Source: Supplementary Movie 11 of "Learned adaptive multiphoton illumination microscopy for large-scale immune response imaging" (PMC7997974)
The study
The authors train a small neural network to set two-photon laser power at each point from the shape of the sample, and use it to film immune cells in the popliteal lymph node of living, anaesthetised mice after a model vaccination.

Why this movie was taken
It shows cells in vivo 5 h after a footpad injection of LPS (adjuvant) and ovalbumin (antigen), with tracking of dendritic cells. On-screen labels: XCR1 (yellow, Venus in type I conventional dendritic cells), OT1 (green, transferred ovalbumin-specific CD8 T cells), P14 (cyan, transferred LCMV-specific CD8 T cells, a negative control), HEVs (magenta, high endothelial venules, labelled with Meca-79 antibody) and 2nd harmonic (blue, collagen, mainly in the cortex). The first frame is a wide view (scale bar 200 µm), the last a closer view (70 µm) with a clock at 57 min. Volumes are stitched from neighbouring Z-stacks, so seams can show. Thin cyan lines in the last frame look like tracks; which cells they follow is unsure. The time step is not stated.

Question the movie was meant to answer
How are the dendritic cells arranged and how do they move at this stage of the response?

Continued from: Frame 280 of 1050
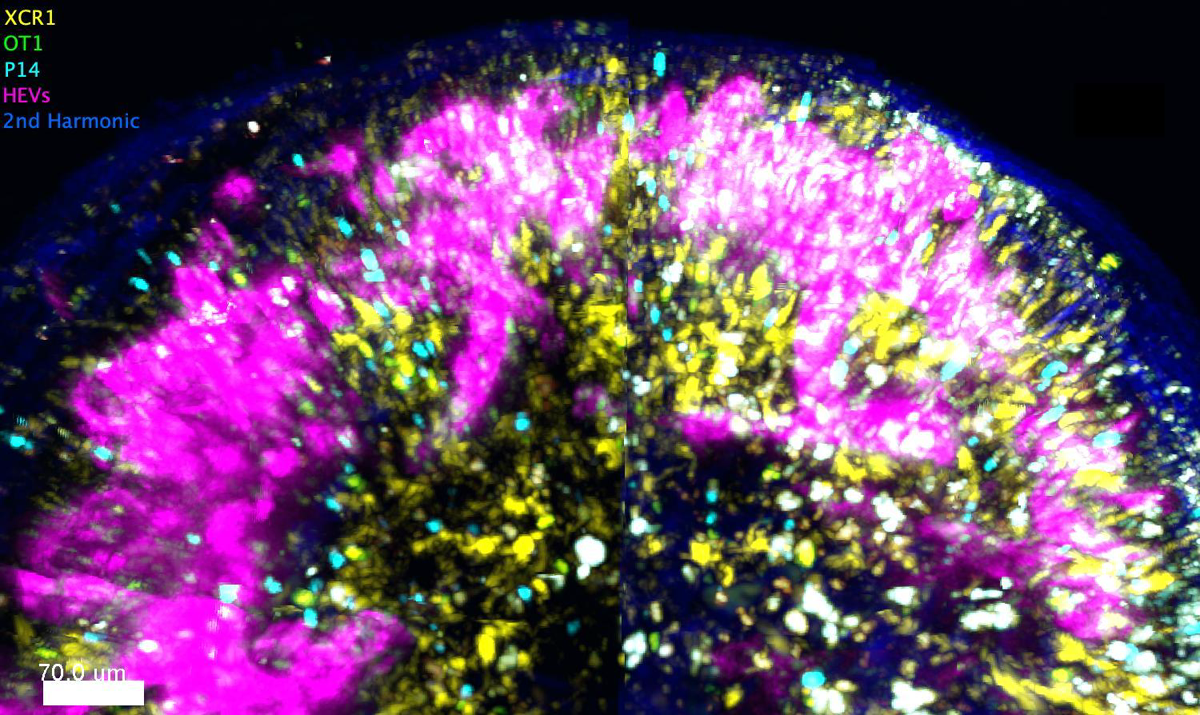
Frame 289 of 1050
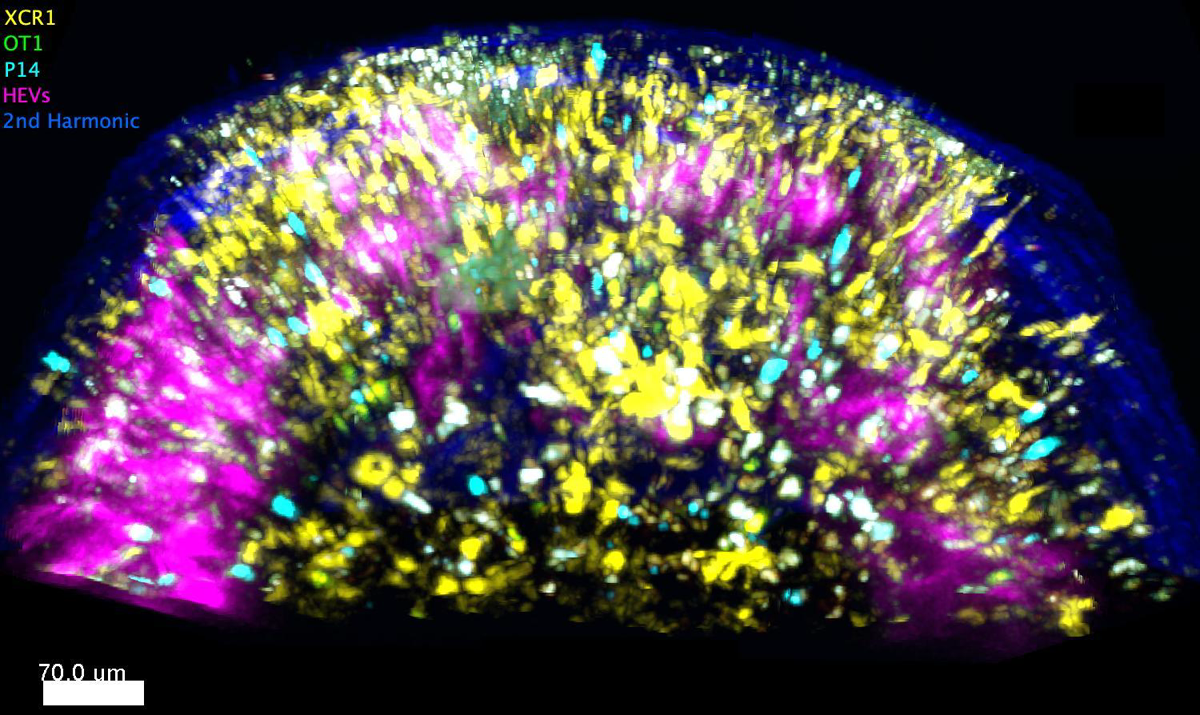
The node has not filled with dendritic cells. XCR1-Venus signal spreads and Meca-79 signal fades in one abrupt step, with stillness on either side, far too fast for migration or new reporter expression. The movie has probably switched to a different recorded volume, depth range or brightness setting, so cells cannot be matched across the jump with confidence and dendritic cell motility is still untested.

The new view does show XCR1+ dendritic cells in a dense, almost continuous band from just beneath the capsule, past the HEVs and into the interior. My earlier description of separate patches, with sparser dendritic cells on the capsule side, was probably exaggerated by bright HEVs and weak Venus display. A T cell leaving these vessels would probably face dendritic cells in most directions.

A few OT1 cells still lie close together with P14 cells beside a slender HEV, arguing against antigen alone gathering them. The hazy patch above them has straight edges, so it is unlikely to be an OT1 cluster.

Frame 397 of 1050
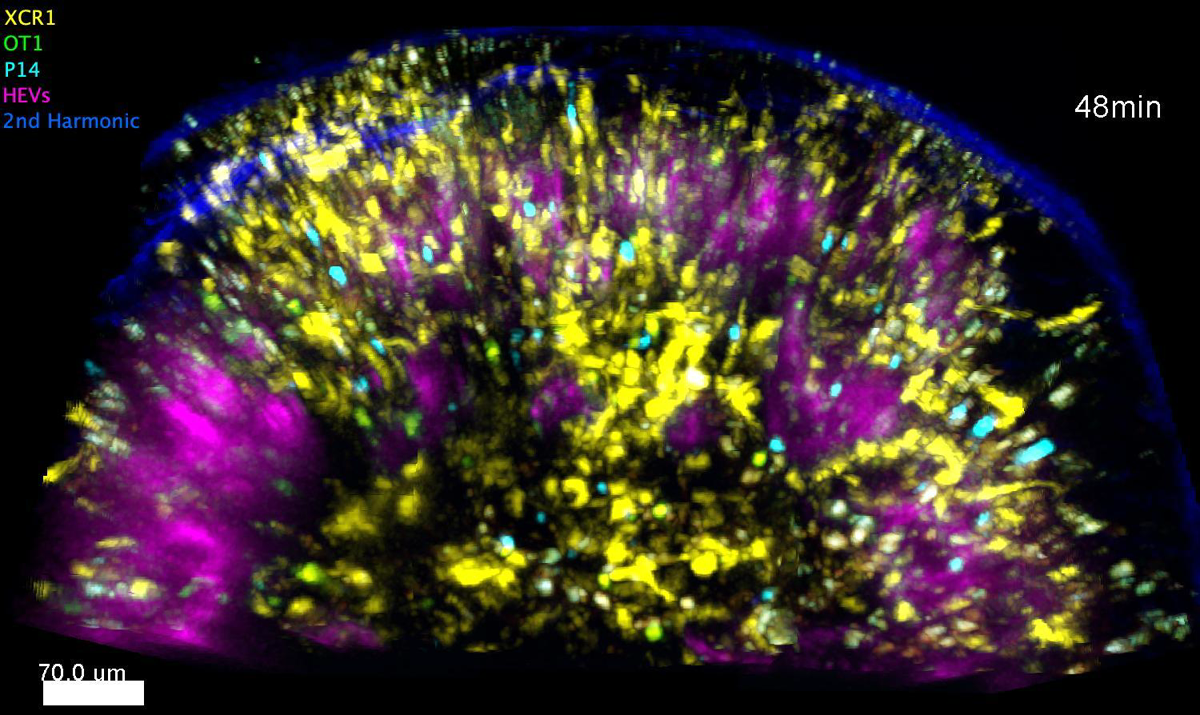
The movie now shows real time, its clock running from 0 to 48 min, and the XCR1+ dendritic cells hold their main territory while the deep interior fills with them. Their dense central network persists between the HEVs, though its thick strands break up and rejoin. In the sparse interior below it, XCR1-Venus coverage rises from about 15% to 25% of the area by 30 min and stays there, while coverage near the capsule falls later. Slow crawling into small groups could do this, but so could tissue drifting through the sampled depth.

The smaller P14 and OT1 cells rearrange between views, near the capsule and beside the slender HEV. That fits lymphocytes scanning a more stable dendritic cell scaffold, though speeds need tracks.

Meca-79 signal drops by about a third within the first 3 min and then changes little. HEVs would not be expected to lose their ligands that fast, so bleaching or illumination is likelier. A collagen band also emerges beneath the capsule as neighbouring multichannel cells fade, which does point to drift.

One correction: many interior multichannel cells vanish before the clock starts, as does the hazy patch, so channel display probably created much of that overlap, weakening my macrophage reading there.

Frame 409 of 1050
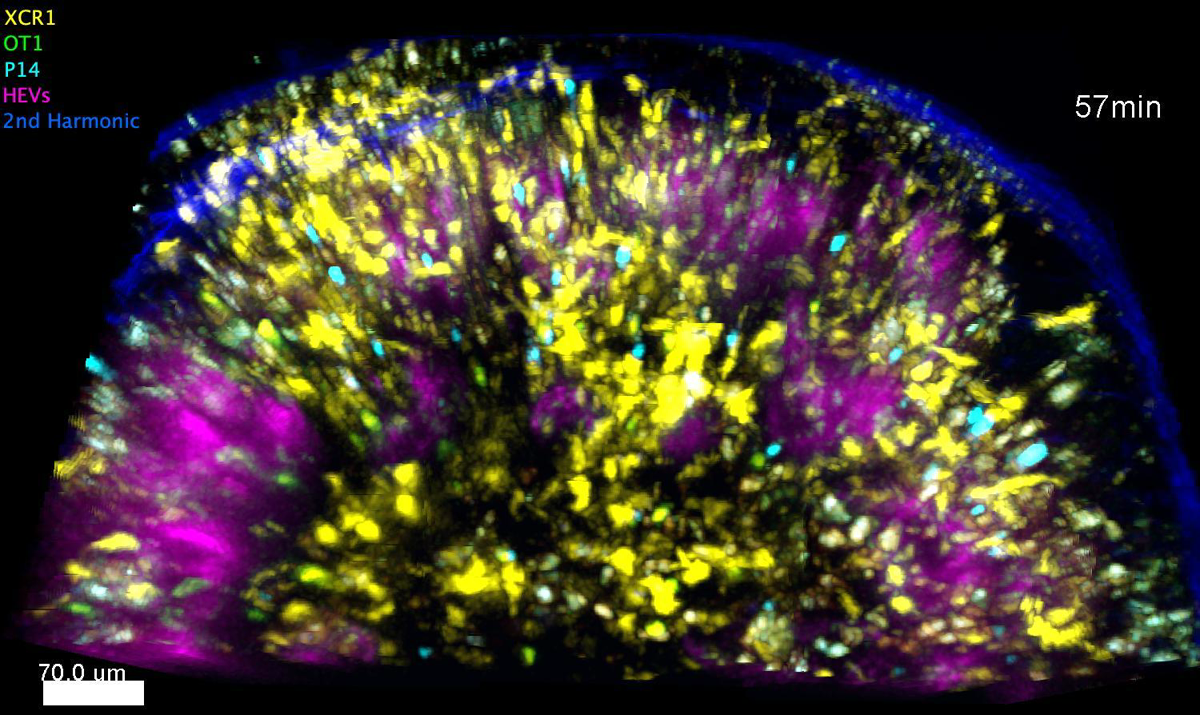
Lymphocyte motility is uneven over these 9 min: some cells shift while others barely move. Near the slender HEV, one probable OT1 cell shifts by roughly 25 µm, about 3 µm/min if it is the same cell throughout, while another close by stays within a few micrometres. Several P14 cells are just as still, and one remains beside a compact XCR1+ cluster until its signal dims at 57 min. Because P14 cells lack their antigen, pausing here cannot be read as OT1 recognition of ovalbumin; ordinary stop-and-go search or crowding could explain it.

The XCR1+ dendritic cells keep their overall network. A hazy XCR1+ area near the large HEV resolves into separate bodies, mainly after 51 min, and a strand on the opposite flank breaks up. Capsular collagen shifts too, so tissue drift through depth may account for much of this.

My last note's contrast between mobile lymphocytes and a stable dendritic cell scaffold was too simple, since several T cells are equally stationary.

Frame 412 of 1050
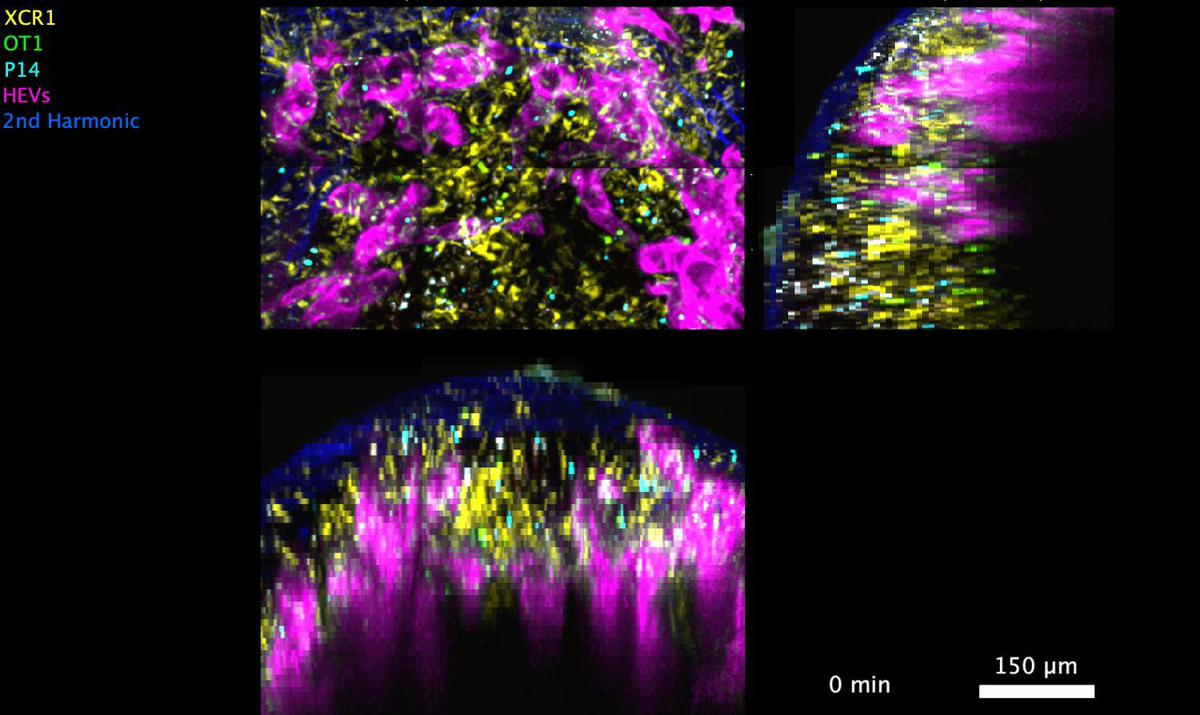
The node has not remodelled here: the display switches to a face-on view and two depth views, with the clock back at 0 min, so this interval adds anatomy rather than motility.

Face-on, several HEVs form rings and branching tubes, with Meca-79 outlining walls around dark lumens, as expected of a label that binds the endothelium. XCR1+ dendritic cells appear as many small, irregular bodies filling the spaces between these vessels, with P14 and a few OT1 cells among them, so a T cell leaving an HEV would probably have dendritic cells close by.

In depth, the two T-cell populations separate more than the face-on view suggests. P14 cells lie mostly 85 to 90 µm beneath the outer collagen, XCR1+ cells around 120 to 140 µm, and probable OT1 cells deepest, around 150 µm or more. OT1 cells could occupy deeper T-zone tissue, but both populations are transferred CD8 T cells expected to share it. P14 signal may instead be lost sooner with depth, or shallow OT1 cells may read as another channel. Multichannel cells are also mostly shallow, as macrophages near the capsule would be, with the same caution. The mixing of OT1 and P14 cells I described from projections was therefore partly overlap.

One correction: cells and vessels smear into columns along depth, so the thick dendritic cell strands and broad HEV masses I described were partly optical.

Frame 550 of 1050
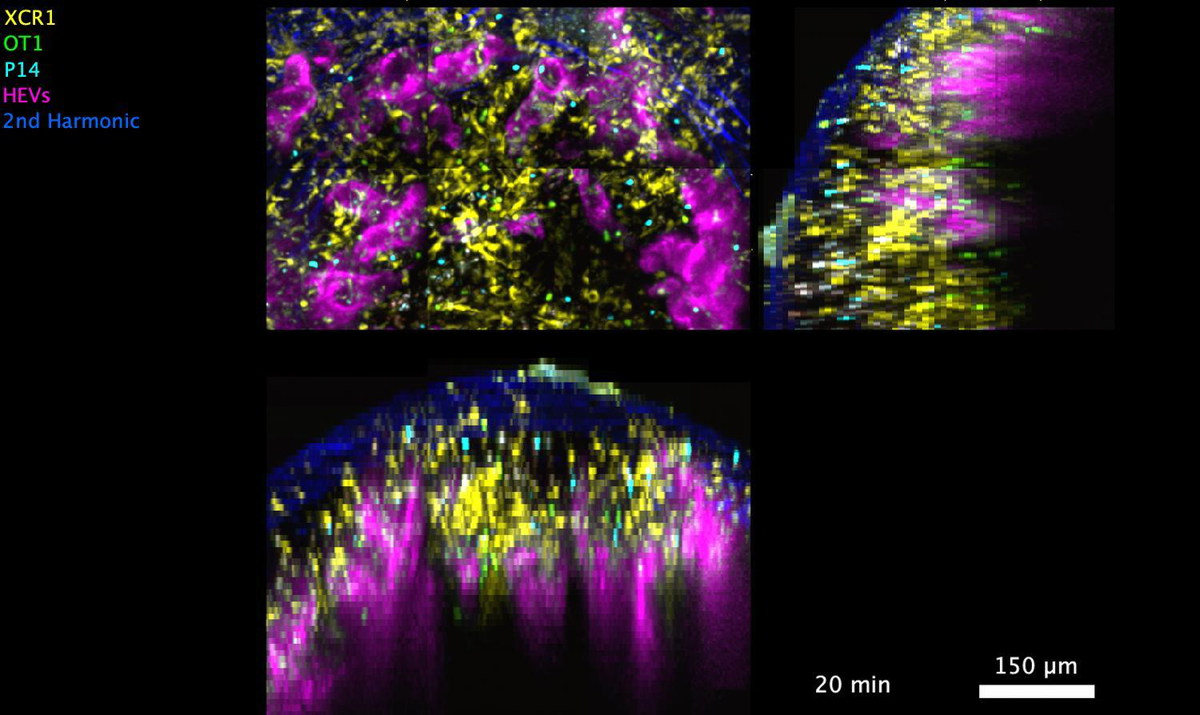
The XCR1+ dendritic cells hold their territory over these 20 min. The dense central group and the strands between HEVs keep their places while individual cell outlines change. This fits resident dendritic cells probing locally with dendrites rather than migrating together, although short displacements would not show at this scale. On the outer flank, XCR1+ cells appear where Meca-79 signal dims, then thin again after 8 min, so this is probably unmasking and a change in sampled depth rather than recruitment.

P14 cells show pauses between changes of place. Their arrangement between the slender and large HEVs differs between 8 and 14 min, yet two stay within about 10 µm from 14 to 20 min, reinforcing that antigen is not needed for pausing.

Meca-79 dims mostly in the first 5 min while the main vessel outlines persist, pointing to bleaching or illumination more than HEV loss. Because the capsule keeps its height in the depth views, the drift I invoked earlier probably cannot explain this dimming alone.

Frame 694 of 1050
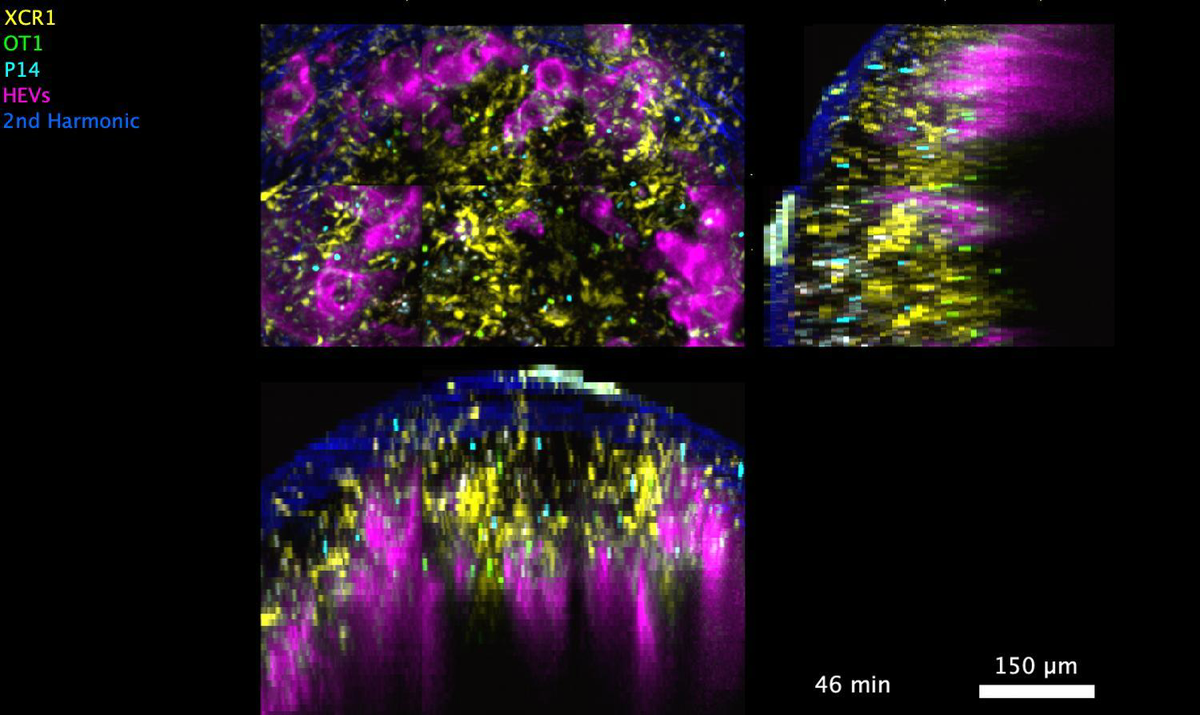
The XCR1+ dendritic cells still behave as residents, holding their main sites over these 26 min while fine outlines change. The compact group beside the small central HEV keeps its place. The interior network looks sparser, mostly after 38 min, but no stream of dendritic cells leaves it, so a change in sampled depth or signal explains this better than emigration.

The T cells show no gathering specific to ovalbumin: probable OT1 cells stay scattered between HEVs, without a growing cluster around dendritic cells. One P14 cell among XCR1+ cells near the inner edge of the view remains within a few micrometres from 35 to 46 min, so long pauses still do not require antigen.

Meca-79 outlines clearer rings around HEV lumens later on, which weakens my bleaching explanation. The recorded window also shifts about 20 µm while vessels stay aligned, so the views are probably drift-corrected, and the steady capsule height I cited cannot rule out drift.

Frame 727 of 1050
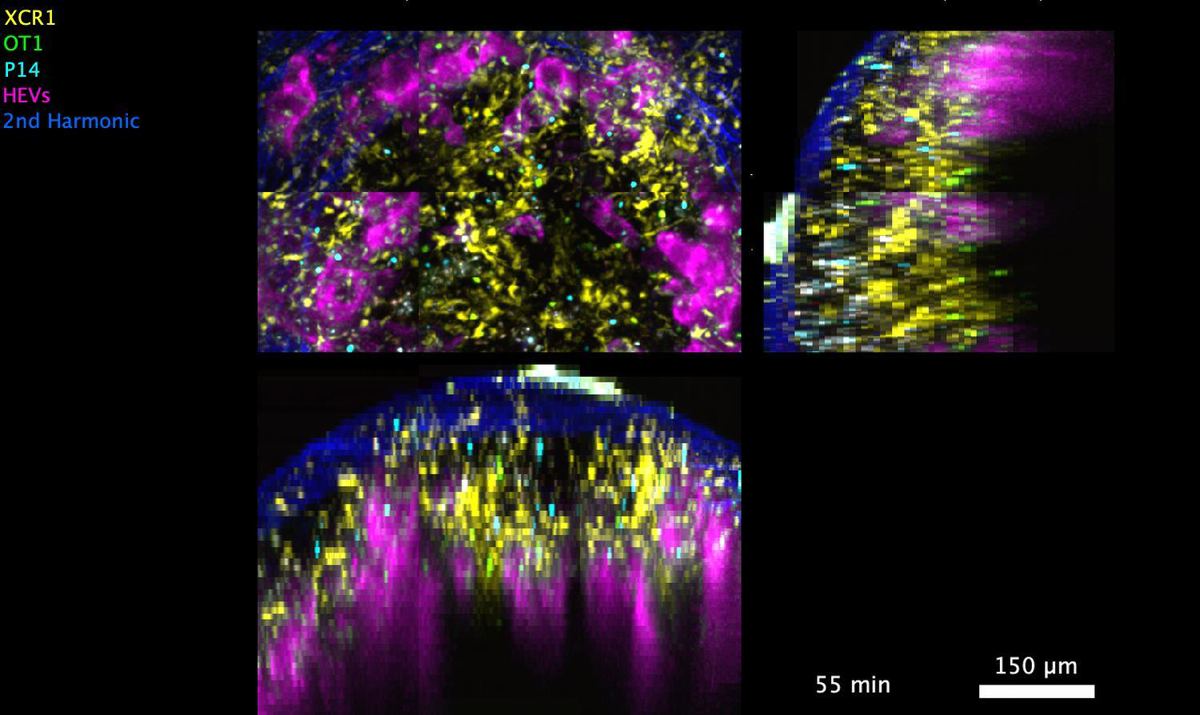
The XCR1+ dendritic cells remain resident while their shapes change locally. Coverage of the interior between HEVs stays near 22% from 46 to 55 min, so the thinning I described has stopped but not clearly reversed. Between the small HEV beside the corridor and the large HEV mass, a strand that is already faint at 46 min becomes a straight, bright XCR1+ process more than 50 µm long by 55 min. It may be a dendrite thickening or a cell stretching, or a process moving into better focus.

T cells here are strikingly still. Of 21 P14 cells visible at 46 min, 13 can be followed within about 10 µm for the whole 9 min, including four around this corridor, as can about 6 of 17 probable OT1 cells. Since both populations pause, antigen recognition cannot be the common cause. Tissue-wide effects of LPS, anaesthesia or cooling could slow them. In other nodes T cells average more than 10 µm/min (PMC4865483), so a cell at that speed would cross 30 µm or more between volumes and escape matching. These still cells may therefore not be typical.

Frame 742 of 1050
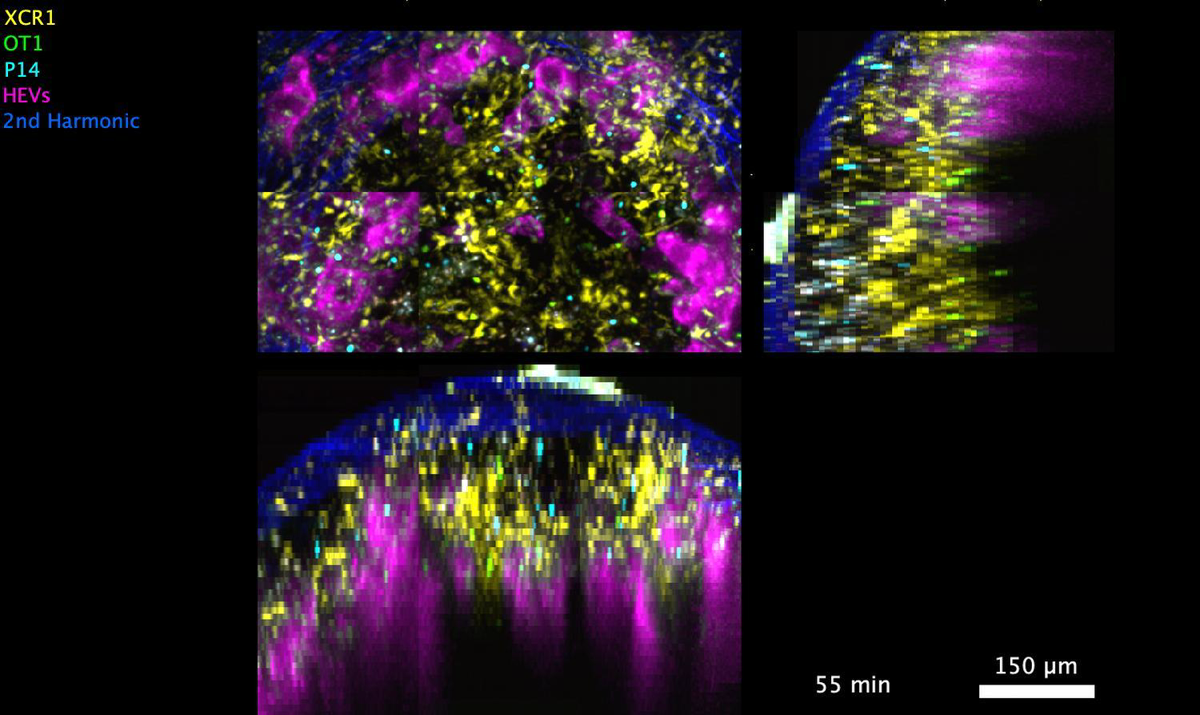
The node shows no change because no biological time passes: the clock stays at 55 min, and every XCR1+ dendritic cell, T cell and HEV is identical in outline and position. This is almost certainly the same recorded volume held on screen. The still P14 and OT1 cells therefore add nothing to the case for pausing, and the long, thin XCR1+ process near the large HEV cannot be called any more stable than it was.

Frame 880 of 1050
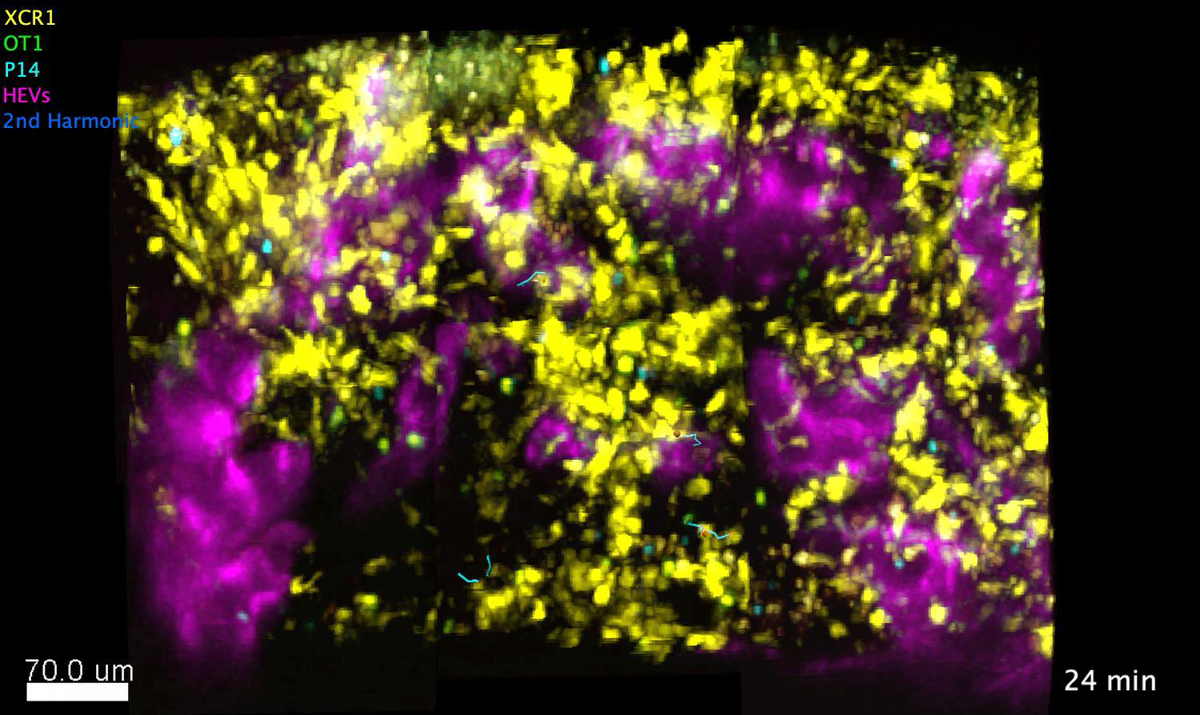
Tracked XCR1+ dendritic cells crawl toward one another and toward existing groups, while the population keeps its overall layout. The clock restarts at 0 min in a closer view with tracks. In the sparse deep interior, two tracked cells start about 24 µm apart and close to about 8 µm by 9 min, each covering roughly 16 µm; they begin near 3 µm/min and slow as they near each other. Their markers are gone by 12 min. A second pair stays neighbours, 7 to 20 µm apart, one cell doubling back while the other moves on by about 20 µm. A cell beside a small HEV moves about 19 µm to the edge of a dense XCR1+ group, and another moves about 15 µm toward the compact group at the upper HEV ring. The longer tracks average only about 1 µm/min. Local clustering is thus more than dendrite probing, and a shared cue or attraction between cells could drive it. It remains a handful of chosen cells seen in projection, so contact is not proved.

XCR1-Venus coverage of this deep interior also rises from about 15% to 28% by 24 min, including beside the converging pair, while the whole field rises much less. That fits groups growing, but no tracked stream feeds them, so a change in sampled depth or signal could contribute. OT1 cells form no obvious cluster.

